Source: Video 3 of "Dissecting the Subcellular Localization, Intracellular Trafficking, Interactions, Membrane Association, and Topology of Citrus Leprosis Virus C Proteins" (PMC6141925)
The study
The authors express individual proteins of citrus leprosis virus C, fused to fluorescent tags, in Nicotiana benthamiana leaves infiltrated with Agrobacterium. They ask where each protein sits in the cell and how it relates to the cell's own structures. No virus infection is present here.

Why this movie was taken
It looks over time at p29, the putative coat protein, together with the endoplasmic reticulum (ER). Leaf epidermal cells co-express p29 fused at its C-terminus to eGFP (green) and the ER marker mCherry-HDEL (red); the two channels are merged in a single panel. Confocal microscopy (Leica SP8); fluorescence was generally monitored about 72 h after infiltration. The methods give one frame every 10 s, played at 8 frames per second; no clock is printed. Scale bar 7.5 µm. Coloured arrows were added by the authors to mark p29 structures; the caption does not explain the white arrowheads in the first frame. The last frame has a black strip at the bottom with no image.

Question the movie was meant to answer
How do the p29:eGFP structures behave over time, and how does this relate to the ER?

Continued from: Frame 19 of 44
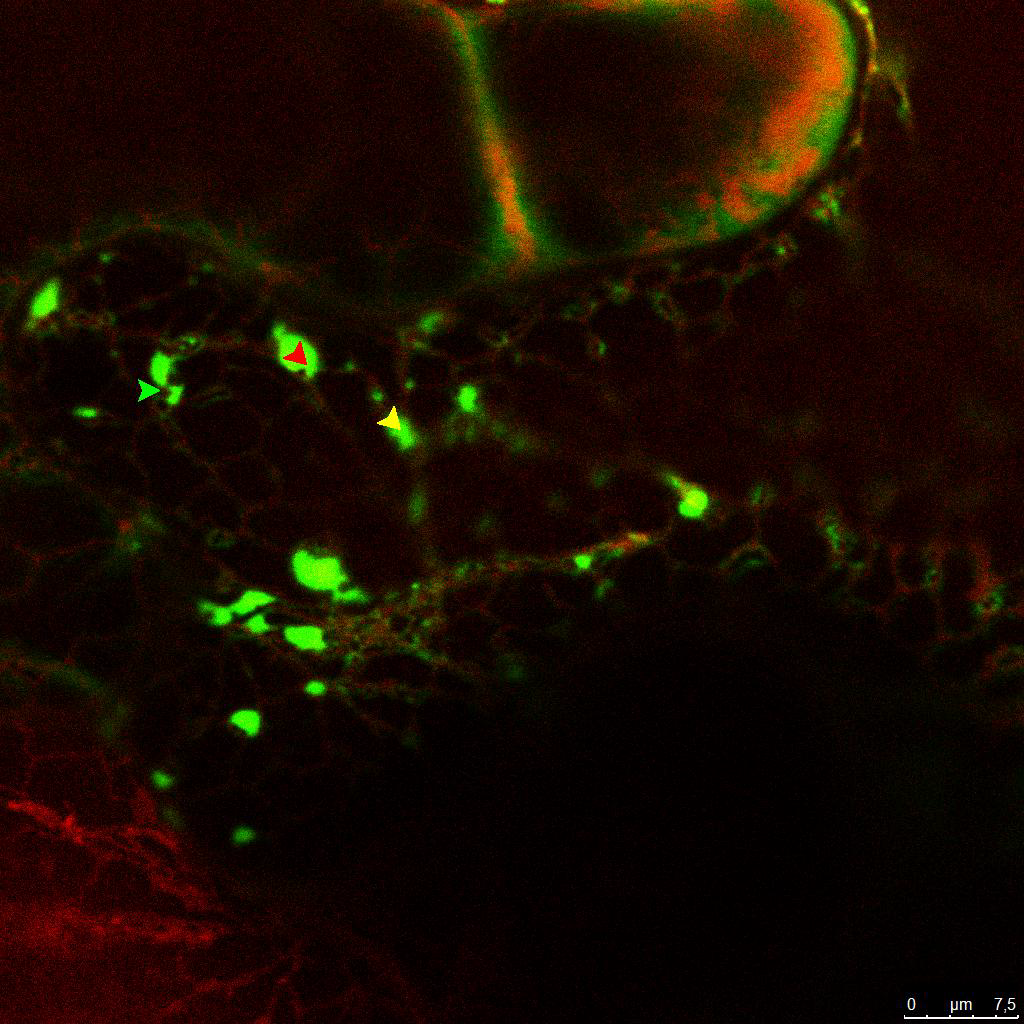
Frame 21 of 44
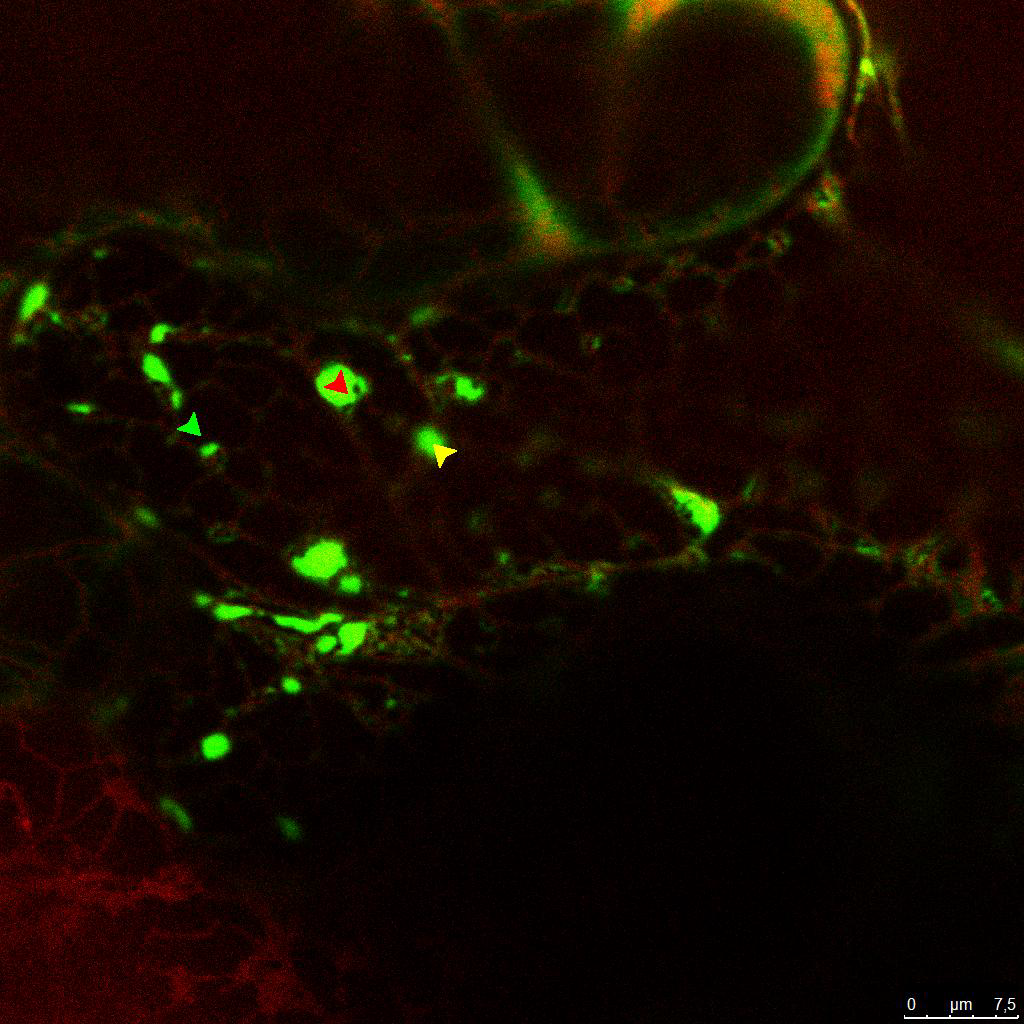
The cell is now pulling a p29 body apart. At the green arrow, the narrow lobe seen earlier itself splits: one piece stays as a tail on the parent, while a small fragment leaves along an ER-lined path, about 1.5 µm in the first 10 s and nearly 3 µm in the next. Separation is now clear, though whether one mass divided or packed bodies came loose is unresolved.

At the red arrow, a large body travels about 3.5 µm and changes from angular to nearly round in the last 10 s, with a small p29-poor pocket at its edge. Stiffness therefore cannot be general: its contents may relax or its parts repack, unless it simply turned.

In the lower cluster, p29 is drawn into sinuous strips along an ER-lined strand. One end hardly moves while the leading part advances the same way as the round body that left the ring, so the strand stretches material between a held end and a moving one. The isolated large body below, by contrast, creeps about 2.5 µm the other way. The large body on the far strand becomes wedge-shaped. Such local and sometimes opposing movements suggest pulling along separate tracks, probably actin-myosin.

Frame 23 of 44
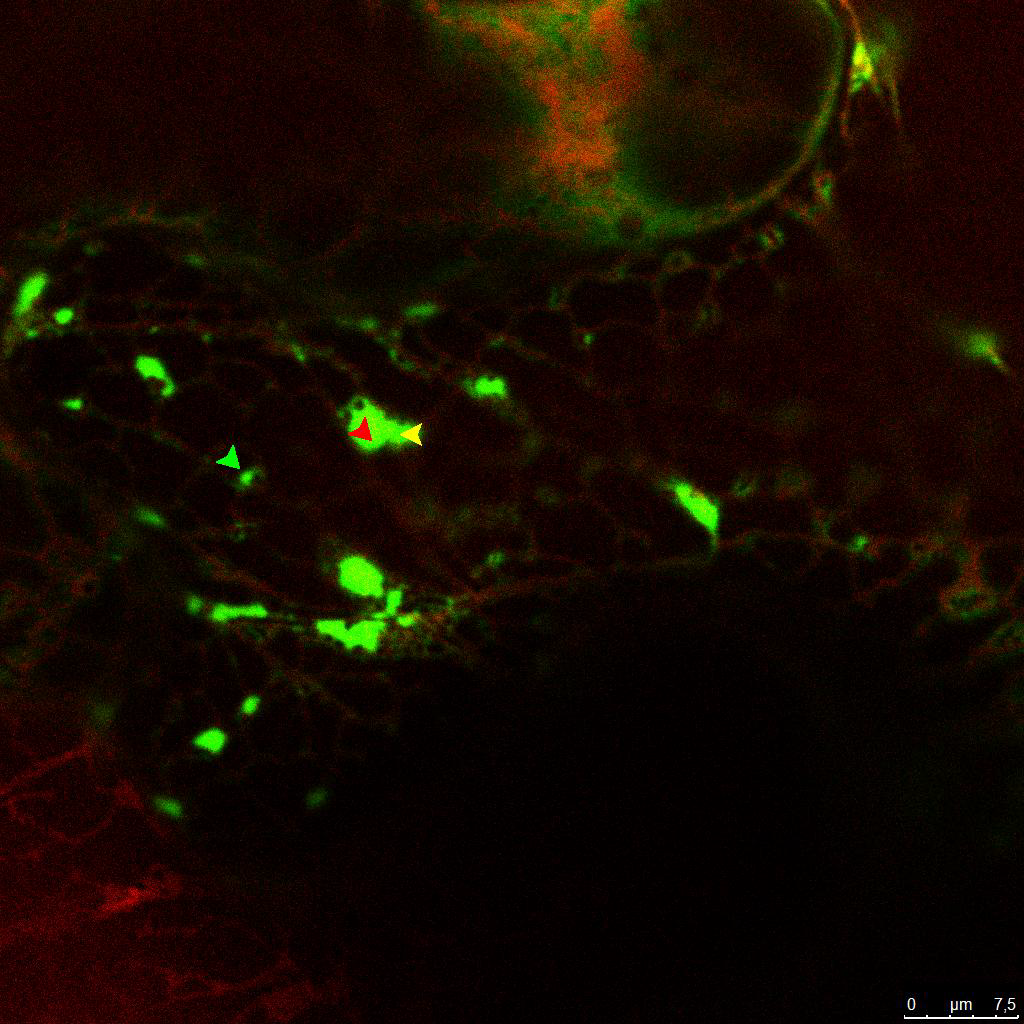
The cell brings two large p29 bodies together and they join within the limits of what this image resolves. The gap at the red and yellow arrows closes mostly because the red-marked body travels nearly 3 µm in the first 10 s. It is still round when it draws up beside its neighbour; 10 s later both form one irregular mass with a shoulder. Coalescence is plausible, but the yellow-marked body was slightly out of focus, so stacking in depth remains possible. The p29-poor pocket persists but moves around the edge, so the body probably rolled during transport.

The green-arrow fragment creeps, then runs about 2 µm along its ER-lined path, again stop-and-go, as in actin-myosin transport, while its parent stays put.

In the lower cluster, part of the drawn-out p29 strip and neighbouring bodies compact into one jagged mass, and the largest mass moves about 2.5 µm toward it. The strip was therefore a transient shape. The wedge-shaped body barely moves. The neighbouring cell pours ER-rich cytoplasm into a strand across its own vacuole, an independent sign that the tissue is streaming actively.

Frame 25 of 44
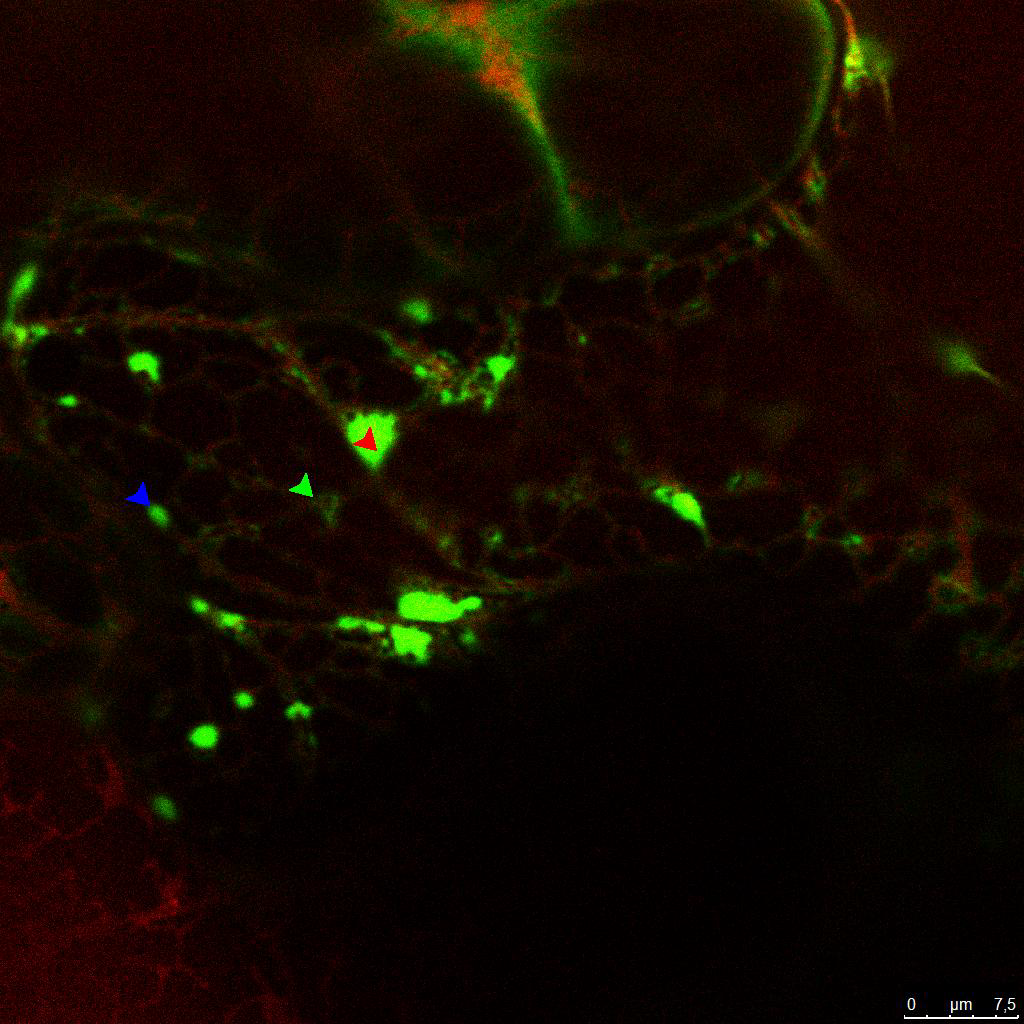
The cell now draws the joined p29 bodies into one compact mass. The shoulder at the yellow arrow is still there 10 s in and has gone after the next 10 s, leaving a mass about 3.3 µm across. Its projected area, about 8 µm², stays above the 6 µm² of the red-marked body before contact, which strengthens the case for coalescence, although overlap in depth is still not excluded. The mass has become triangular, its point aligned with an ER-lined strand that is now clear on both sides of it, so tension along the strand probably shapes it.

The strand leads toward the lower cluster, whose largest mass travels about 5 µm and elongates, taking up or packing against small neighbours; the jagged mass follows the same way, mostly in the last 10 s. Below them a small body moves steadily at about 0.3 µm/s.

The green-arrow fragment pauses as a curved body; then only a faint p29 structure lies about 5 µm farther on, perhaps the same fragment leaving focus. The blue-arrow body barely moves. An ER-rich patch gathers among fine p29 granules in the upper lobe. In the neighbouring cell, the bridge across the vacuole thins as its ER-rich core withdraws.

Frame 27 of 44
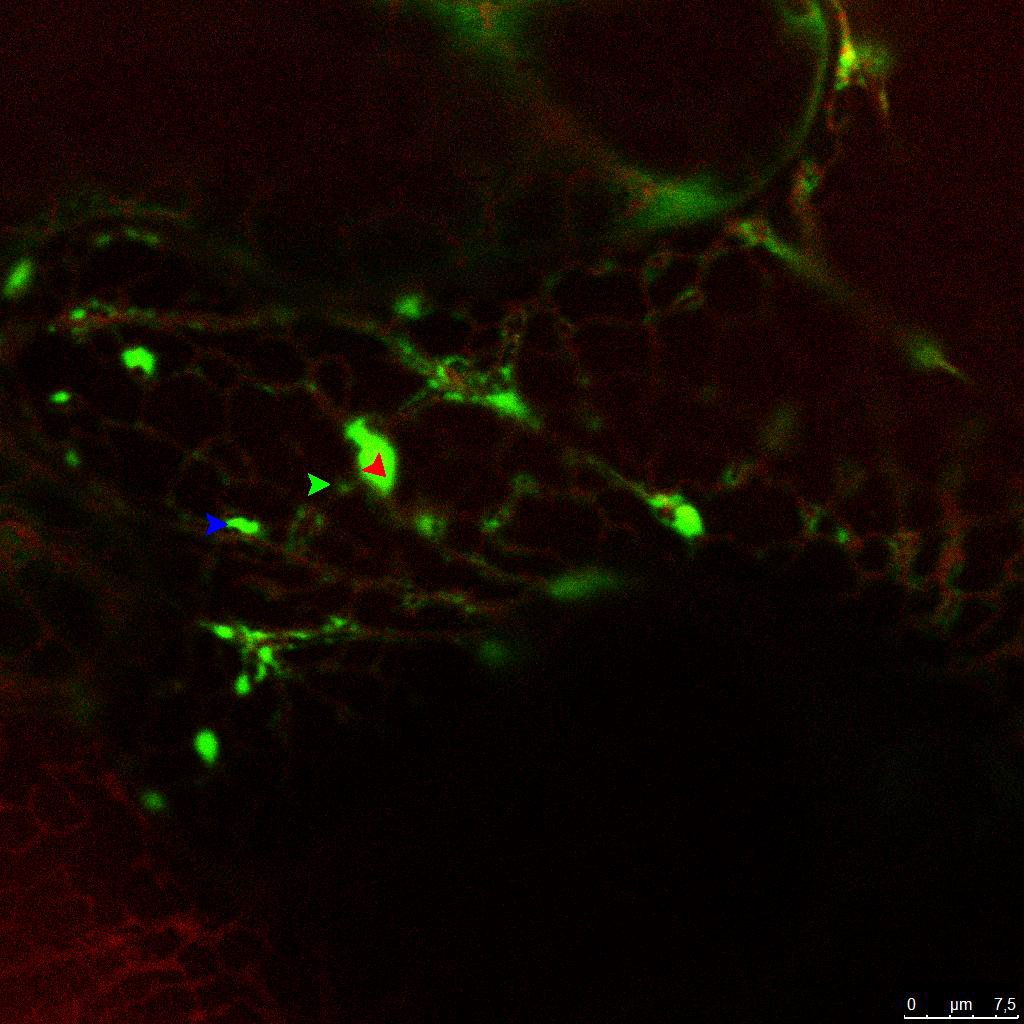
The cell now carries the two largest p29 bodies of the lower cluster away along the ER-lined edge. The leading one stretches to about 7 µm in the first 10 s, then lies roughly 10 µm from its starting place (about 0.5 µm/s). The other follows more slowly, so the two did not fuse. Both end dim and blurred, so they probably follow the curving cortex out of focus rather than dissolve.

The blue-arrow body, almost still before, now moves along its ER strand at about 0.3 µm/s, again stop-and-go. The faint green-arrow structure persists and comes close to the large red-marked mass, without visible merging. That mass moves little but lengthens to about 5 µm with a knob at one end: tension, or incompletely merged parts reappearing.

In the upper lobe, p29 is drawn out along a strand now visible toward the wedge-shaped body, which rounds. Across the wall, the neighbouring cell slides the foot of its vacuolar bridge about 7 µm along its own cortex, mostly early, as cytoplasm collects there.

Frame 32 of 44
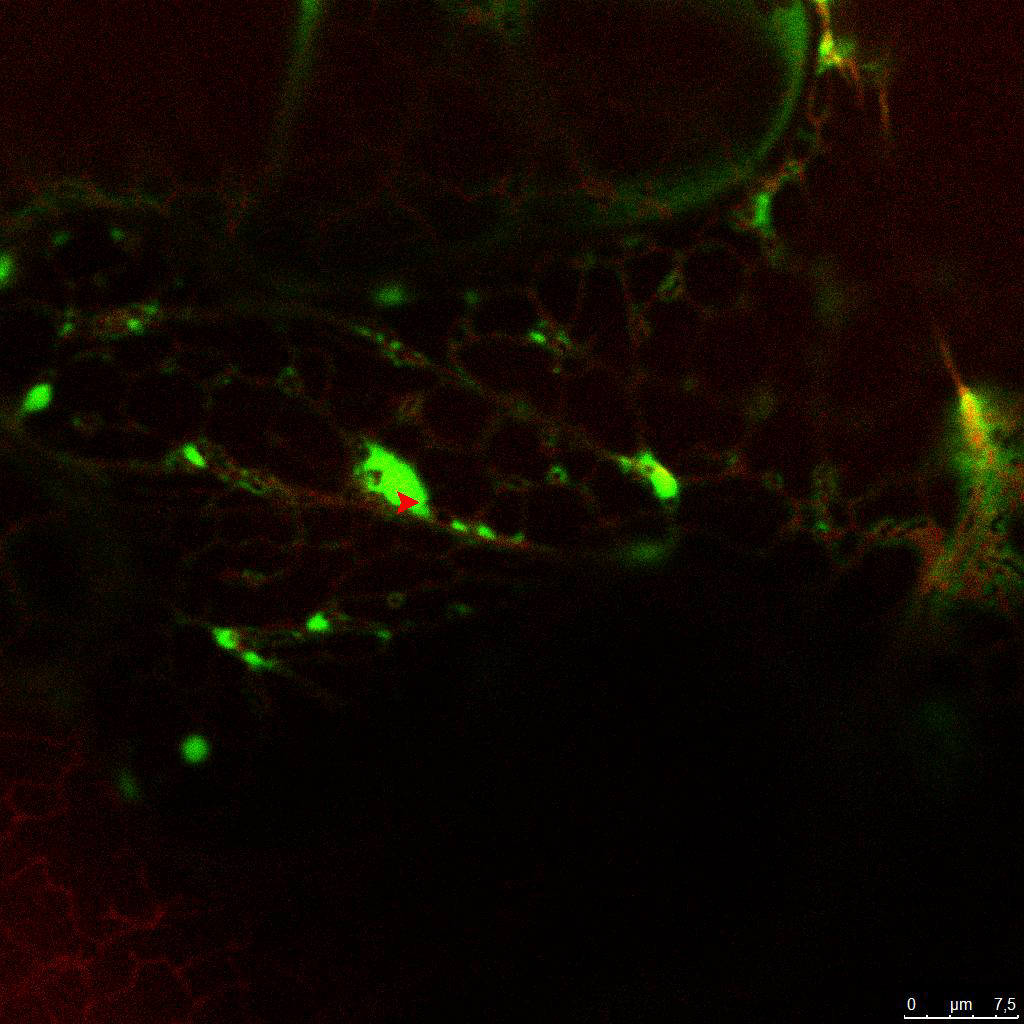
The cell delivers the blue-arrow p29 body into the large red-marked mass. In the first 10 s it runs about 7 µm along its ER-lined route (about 0.7 µm/s) and touches the mass; 10 s later no separate body is resolved. The mass is also larger than before, about 9.7 µm² against 8.5, so coalescence looks likely, though close packing is possible. The mass does not round up, and a p29-poor pocket reappears inside it, so its contents probably stay incompletely mixed or enclose something unlabelled.

Later, ER and faint p29 thicken into a strand along its flank, and a row of small p29 bodies extends from its lower end. These may be shed from the mass or may have arrived along the strand.

Granular p29 streams to the wedge-shaped body, which lengthens, then compacts again, consistent with uptake or with some granules passing on. A body in the upper lobe stays still for 20 s, then moves about 7 µm in 30 s. On the far side of this same cell, ER-rich cytoplasm surges in within the last 10–20 s, yet nearby ER meshes persist. The neighbouring cell's old vacuolar bridge has withdrawn.

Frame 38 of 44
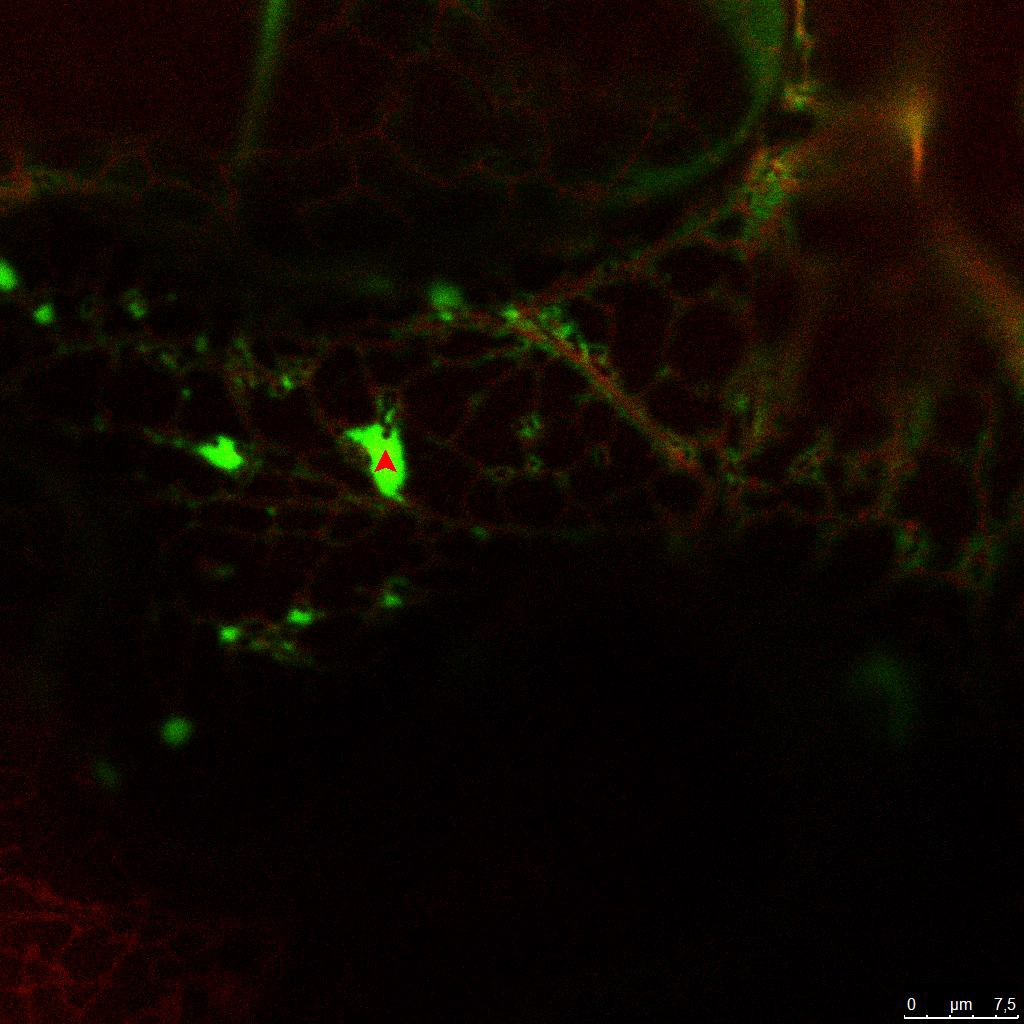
The cell now joins two more p29 bodies and strips the wedge-shaped one from its long-held place. On the upper lobe's ER strand, one body covers about 3 µm, then 7 µm, in successive 10 s steps to meet a slower neighbour. They remain one irregular mass for the next 40 s, good evidence for lasting adhesion or coalescence without rounding.

The wedge-shaped body first stretches into a long-necked shape along its strand, then runs back about 7 µm in 10 s and continues. An ER-rich strand reaches it from the wall at this stage, so remodelling probably loosened its anchor. By the end it has dispersed or moved; a blurred body farther along may be it.

The red-marked mass stays put but turns triangular, with ER and fine p29 at its upper end. Its row of small bodies is first drawn into a tail and then disappears, through uptake or departure.

A branched, ER-rich strand briefly spans the vacuole, then blurs out of focus, while the far-side cytoplasm thins into open ER meshes with fine p29.

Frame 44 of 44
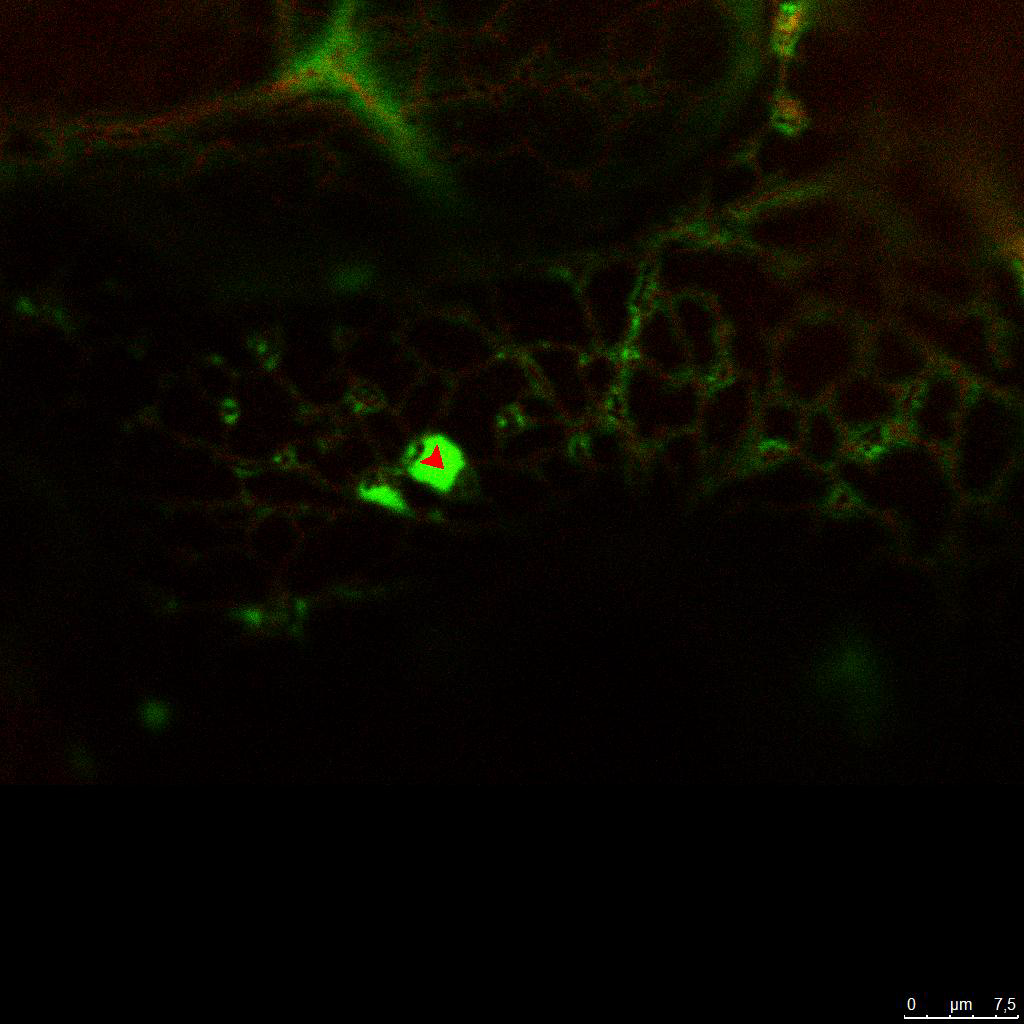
The cell delivers another large p29 body to the red-marked mass, but the two do not fuse. The newcomer, probably the body that had just formed by joining on the ER strand, runs about 8 µm in the first 10 s (0.8 µm/s), then parks beside the mass for 50 s, stretching but staying distinct. Proximity alone is therefore not enough for merging. Another elongated p29 body lies on the same strand for a single frame and is gone 10 s later.

The mass itself rounds, shows a small side lobe, elongates to about twice as long as wide as that lobe is no longer resolved, and is nearly round again within about 20 s. Joined p29 can therefore relax slowly, perhaps once pulling eases. Its p29-poor pocket persists and is dim in the mCherry channel too, so it probably encloses or wraps something unlabelled rather than ER lumen. Nearby p29 rings with dark centres could be smaller versions.

The thick ER strand loosens into open polygons lined with fine p29, while a body rich in both markers leaves along the wall. Overall, p29 bodies travel, part and sometimes join along a continually remodelled ER; actin-myosin is the likely motor, but untested here.

